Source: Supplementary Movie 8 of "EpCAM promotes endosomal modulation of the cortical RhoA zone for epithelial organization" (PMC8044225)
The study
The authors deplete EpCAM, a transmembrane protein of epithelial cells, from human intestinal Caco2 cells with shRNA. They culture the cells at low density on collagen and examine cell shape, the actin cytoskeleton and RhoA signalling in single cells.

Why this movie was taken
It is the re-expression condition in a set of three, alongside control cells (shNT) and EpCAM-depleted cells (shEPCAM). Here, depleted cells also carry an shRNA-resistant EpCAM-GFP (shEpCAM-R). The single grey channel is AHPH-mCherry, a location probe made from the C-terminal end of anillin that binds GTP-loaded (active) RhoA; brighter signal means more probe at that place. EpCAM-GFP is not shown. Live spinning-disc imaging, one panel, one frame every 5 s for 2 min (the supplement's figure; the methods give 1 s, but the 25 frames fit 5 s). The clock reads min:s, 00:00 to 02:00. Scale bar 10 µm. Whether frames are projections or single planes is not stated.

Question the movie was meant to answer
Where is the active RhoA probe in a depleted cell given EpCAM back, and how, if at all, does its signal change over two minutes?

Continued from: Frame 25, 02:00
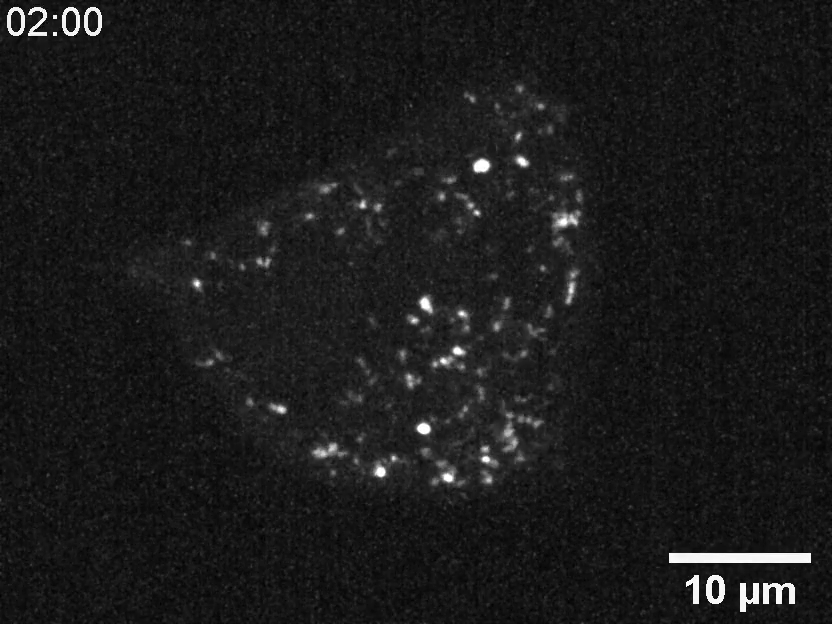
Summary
RhoA cycles between inactive and GTP-loaded states. When active, it drives actin assembly and myosin contraction, so its position influences cell tension and shape. At 00:00, this single, spread Caco2 cell carries the active-RhoA probe as dense ribbons at two corners, looser clusters at a third, and many internal puncta.

At the side and upper corners the structures reorganize within 5 s: a mesh at 00:20, a wedge and fine lines at 00:45, broken clumps by 01:15. The third corner changes more slowly. Folding or ruffling membrane probably contributes, and rapid RhoA cycling may too. Over this turnover runs a steady loss. By 02:00 the side and upper corners hold about a fifth of their starting signal and the third about a third, while the core keeps about 70%. The side corner also narrows, from about 7 to 4 µm behind its tip, although most of the outline holds.

Internal bodies behave as a mixed membrane population. Some apparently travel (00:45–00:55), form tubules (01:15) or split, whereas the bright punctum above the base stays fixed.

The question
The movie answers most of it. The probe lies in peripheral patches, mainly at corners, and in scattered internal puncta, not in a continuous cortical band (00:00, 00:20). Its peripheral pattern changes every few seconds, and corner signal falls throughout, without a cell-wide pulse, while the margin below the upper corner keeps over 80%.

Bleaching probably explains the 25–30% dimming of cytosolic haze and of most steady puncta bright enough to follow but not clipped. It cannot explain the much larger corner loss. The brightest puncta are clipped by the display, so their constant brightness says little. Membrane folding, focus and possible lipid binding limit what probe position says about RhoA activity.

In the study's matching movies, the control cell shows mobile puncta, while the depleted cell holds bright patches in an arc that hardly changes in two minutes. The re-expressing cell is dynamic like the control, though with denser corner ribbons. That fits a rescue of turnover, but one cell per condition cannot establish it.

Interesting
First, the corners lose probe while the neighbouring margin does not, and the side corner narrows as it dims. The cell may be inactivating RhoA there or losing membrane folds. I am confident of the dimming and fairly confident of the narrowing, not of the cause. Co-imaging a membrane marker and a RhoA-binding-defective AHPH, with bleaching correction, would separate these.

Second, bright puncta differ in mobility: the one above the base moves about 0.3 µm in two minutes, the central one creeps about 1 µm within the first minute, and one along the base slides roughly 2.5 µm toward the side corner, apparently in steps. Tethering and slow actin- or motor-based transport could explain this. I am confident of the difference. Rab markers, faster imaging, nocodazole and latrunculin would test it.

Third, puncta crowd beside a persistent probe-poor region about 10 µm wide, probably the nucleus. Some could be recycling endosomes. In the study's two-colour control movie, some AHPH spots meet and overlap spots of EHD1, a protein implicated in breaking up tubular recycling endosomes [PMC4214196]. Identity here remains a guess. DNA, Rab11 and EHD1 markers would test it, and RhoA inhibition with C3 would show whether punctate probe needs active RhoA.

